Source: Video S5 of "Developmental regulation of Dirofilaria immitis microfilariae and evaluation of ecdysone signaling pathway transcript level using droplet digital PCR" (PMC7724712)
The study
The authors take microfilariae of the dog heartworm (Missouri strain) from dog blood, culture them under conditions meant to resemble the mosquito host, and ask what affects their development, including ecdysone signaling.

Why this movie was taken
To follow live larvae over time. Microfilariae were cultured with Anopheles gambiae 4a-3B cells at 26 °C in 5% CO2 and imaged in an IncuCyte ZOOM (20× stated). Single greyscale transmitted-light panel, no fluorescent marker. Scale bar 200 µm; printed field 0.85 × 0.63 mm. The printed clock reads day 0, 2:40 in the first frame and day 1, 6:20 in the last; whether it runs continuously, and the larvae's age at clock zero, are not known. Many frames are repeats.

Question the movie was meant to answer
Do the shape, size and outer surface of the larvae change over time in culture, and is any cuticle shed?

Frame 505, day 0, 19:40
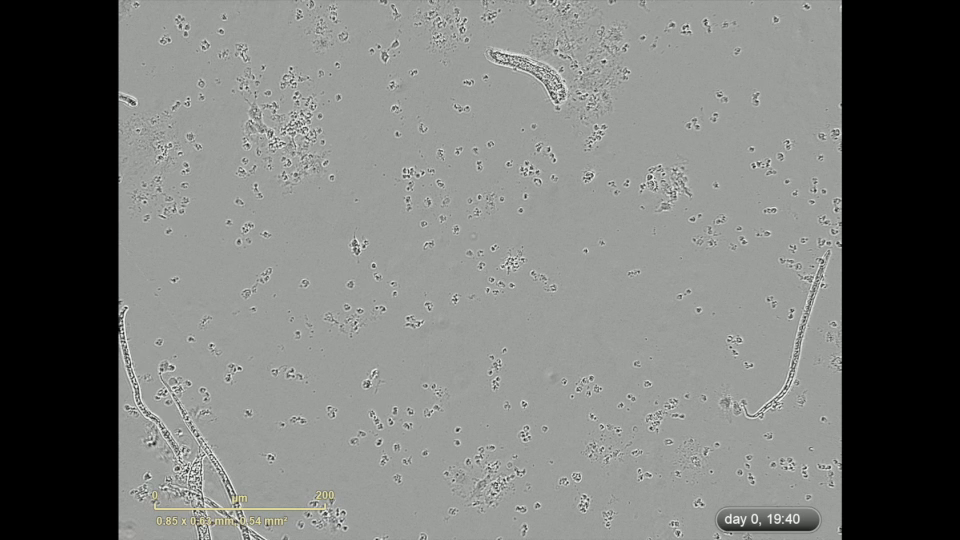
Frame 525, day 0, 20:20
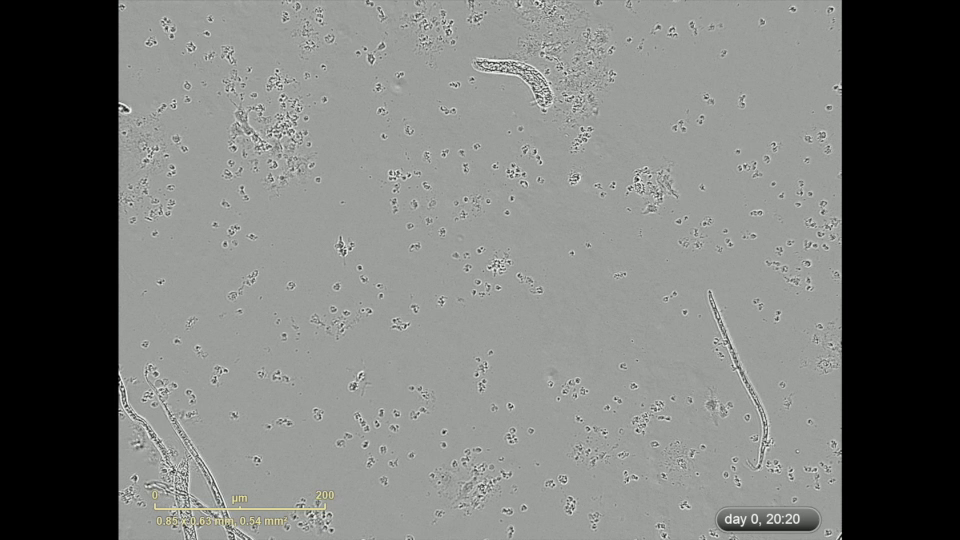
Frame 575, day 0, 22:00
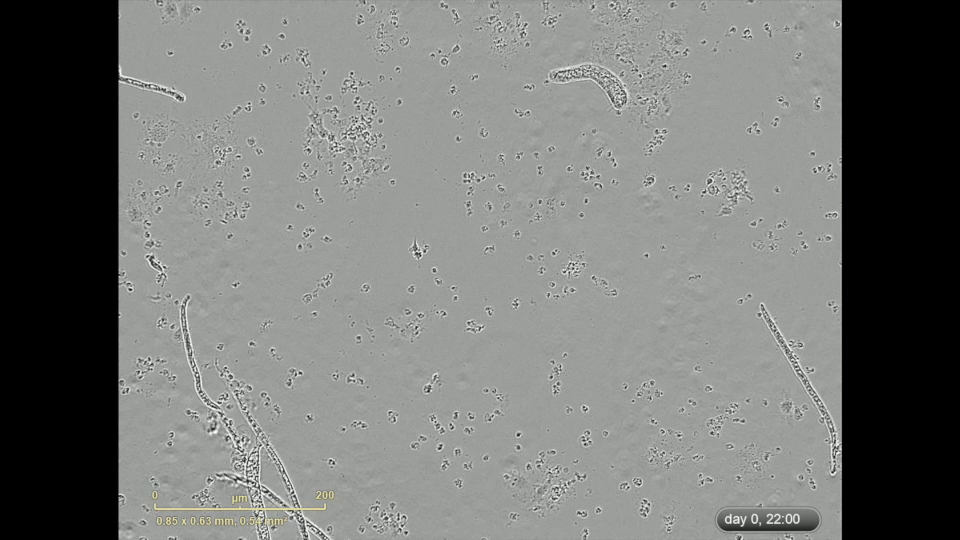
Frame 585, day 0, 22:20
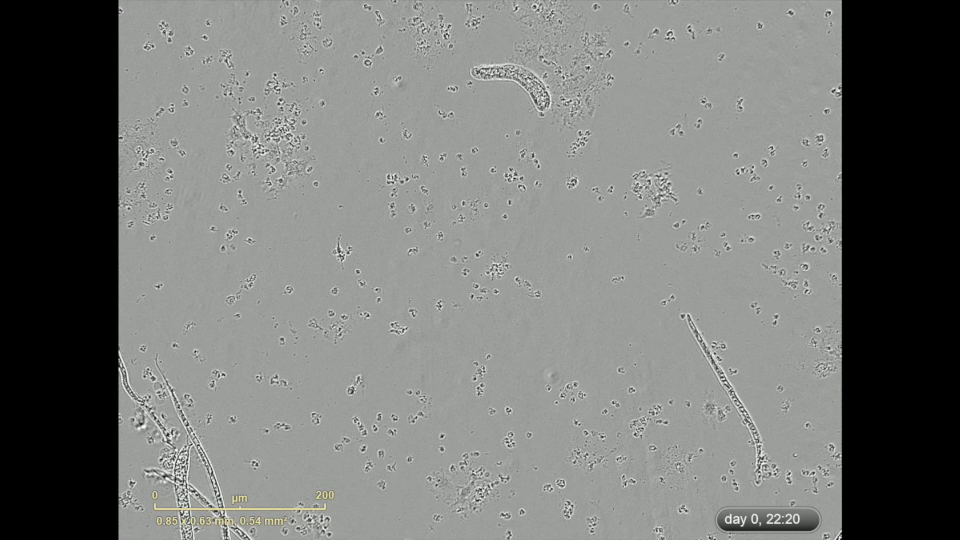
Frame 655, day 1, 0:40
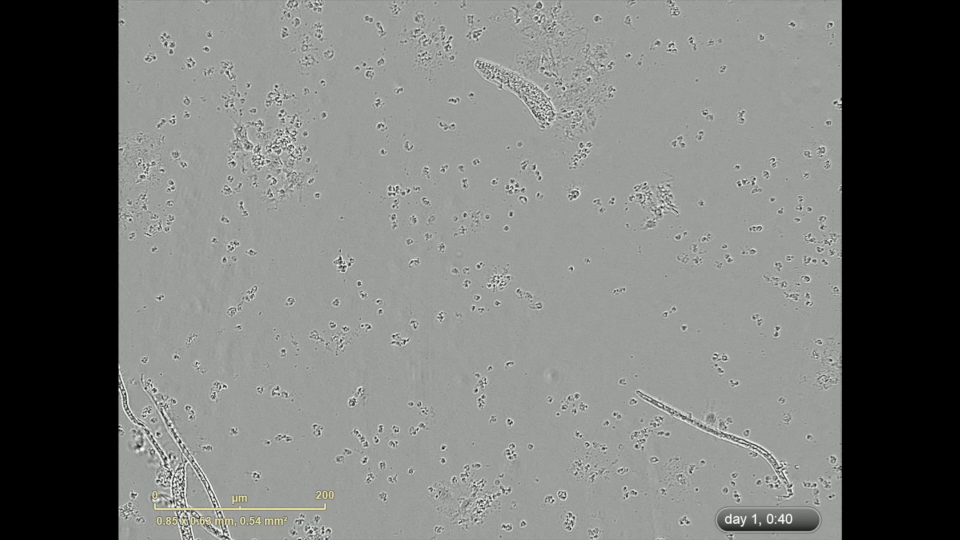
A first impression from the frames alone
The thick larva's apparent volume jumps within about two hours, too fast for growth. The notes give 113 to 120 µm in length, about 16 to 21 µm in front width and 23 to 26 µm in rear width between 22:40 and day 1, 0:40. If the body stayed round, those numbers mean a local volume gain of roughly 1.4-fold at the rear and 1.8-fold at the front. Tissue growth cannot plausibly do that in two hours. The dark body margin fades over the same hours, while neighbouring cells keep their contrast. Water entry after loss of osmotic control, collapse of a round worm into a flatter one, or an outer layer lifting by fluid uptake before a moult would all fit. The first two mean the animal is failing and the last means it is developing, so this short window matters most for reading the larva.

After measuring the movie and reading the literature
Heartworm larva swells within about two hours
One cultured heartworm larva (1 of 1 thick larva in view) widened over about two hours while its outline lost contrast; its granular contents spread and a gap opened under part of its surface, and one focal plane cannot say whether it was swelling, flattening, dying or developing.

A sausage-shaped heartworm larva beside a patch of mosquito cells widens quickly about 20 hours into this movie. It is one larva, the only thick one in view. No focus stack, viability dye or second case exists, so cause and fate are untested.

The widening is real. The file holds one true capture every 20 minutes. Rim-to-rim width rose from 15.9 to 21.1 µm at the front and 23.0 to 26.9 µm at the rear, and length from 116 to 123 µm. If the body were round, volume rose 1.3- to 1.55-fold, or 1.25- to 1.4-fold within 22:40-24:40, depending on the edge trusted. By the mask the rise is concentrated in two hours, but by the rims it had begun earlier. The edge lost about a quarter of its contrast while nearby cells did not. Blurring earlier frames to match adds at most 1.2 µm, and the one slender larva measured kept its width.

What fills the extra width? I first thought the outer layer was lifting off the front, because the distance from rim to inner dark margin grew by about 3 µm on each side. A second test, the extent of granular texture, narrows that. The contents themselves widened, from 11.9 to 14.5 µm at the front, 13.2 to 17.1 in the middle and 17.8 to 19.2 at the rear, and a lasting gap opened on one front side only. So the gap explains about half of the front gain. Fluid entering the whole larva, with partial separation of the outer layer, fits best; flattening at constant volume remains a serious rival.

Is it dying or developing? Strong bends (45-53°) stop by 24 h and contrast does not return. But the larva had been as still for hours earlier and then bent again, and its body still turned until 27:40. The paper also warns that motility falls with development. I leave this at even odds.

The paper anticipates much of it. It defines late sausage by front enlargement and elongation, notes separation of the outer cuticle, and starts late sausage at 21 s of this video, frame 631 or 23:40 at an assumed 30 frames per second. Fig. 4 scores many late sausages degenerate. Dying C. elegans shorten and then re-expand, with osmotic swelling proposed, but after movement ends.

What is left as new is the speed, the dimming and the spread of contents in one larva. A focus stack with a viability dye on several larvae would decide.

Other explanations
1. A round worm going flatter at constant volume (22%). For: wider contents with a fainter edge follow directly, and contrast cannot separate thinning from dilution. Against: length also rises and area grows 15%; no reason for a gap under the outline.
2. Outer layer lifting with little change of the body inside (15%). For: rim to dark margin grows about 3 µm on each front side. Against: the contents themselves widen, by 2.6 µm at the front and 3.9 µm in the middle. This was my first reading and the added test came out against it.
3. Developmental enlargement of tissue (10%). For: the authors stage it as development, with front enlargement and elongation. Against: x1.25-1.38 in two hours is too fast for synthesis alone.
4. Focus, roll or blur (3%). Against: steady cell contrast, blur test, slender larva, persistence for six hours.
Death contraction as in C. elegans is not a separate cause but a possible setting: length fell from 136 to 116 µm before the swelling. Against it, the larva bent strongly while short (20.7-22 h), so that shortening was not post-mortem.

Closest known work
PMC7724712 (source, opened): same larva and change, front enlargement, elongation and cuticle separation. Left as new: its speed, the fall in contrast, and the spread of contents, in 1 larva.
PMC5863043 (opened at passages): dying C. elegans shorten, then regain length, osmotic swelling proposed. Same order; differs in species and stage, and its contraction follows cessation of movement whereas this larva was still bending.
PMC6991945 (opened at passages): water influx and vacuoles in drug-treated nematodes; here no drug and no vacuoles that I saw.
PMC4382832 (opened at passages): D. immitis L1 in mosquitoes, some melanised and dead; no time course of one larva.
Searches 17-19, 26, 27, 31, 32, 35, 36 gave no time-lapse of a filarial L1 swelling; open PMC subset only.

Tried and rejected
Cuticle lift as the source of most of the front gain: proposed from a check, not upheld by a check. Lean towards death: withdrawn to even odds, as earlier quiet spells were as still. Blur and field-wide contrast change as causes. A check rear widths and volumes discarded, because the edge finder jumped to granules. First slender-larva segmentation caught the black frame, redone in a check. Texture persistence uninformative. Mid-body rim-to-margin distances too unstable.

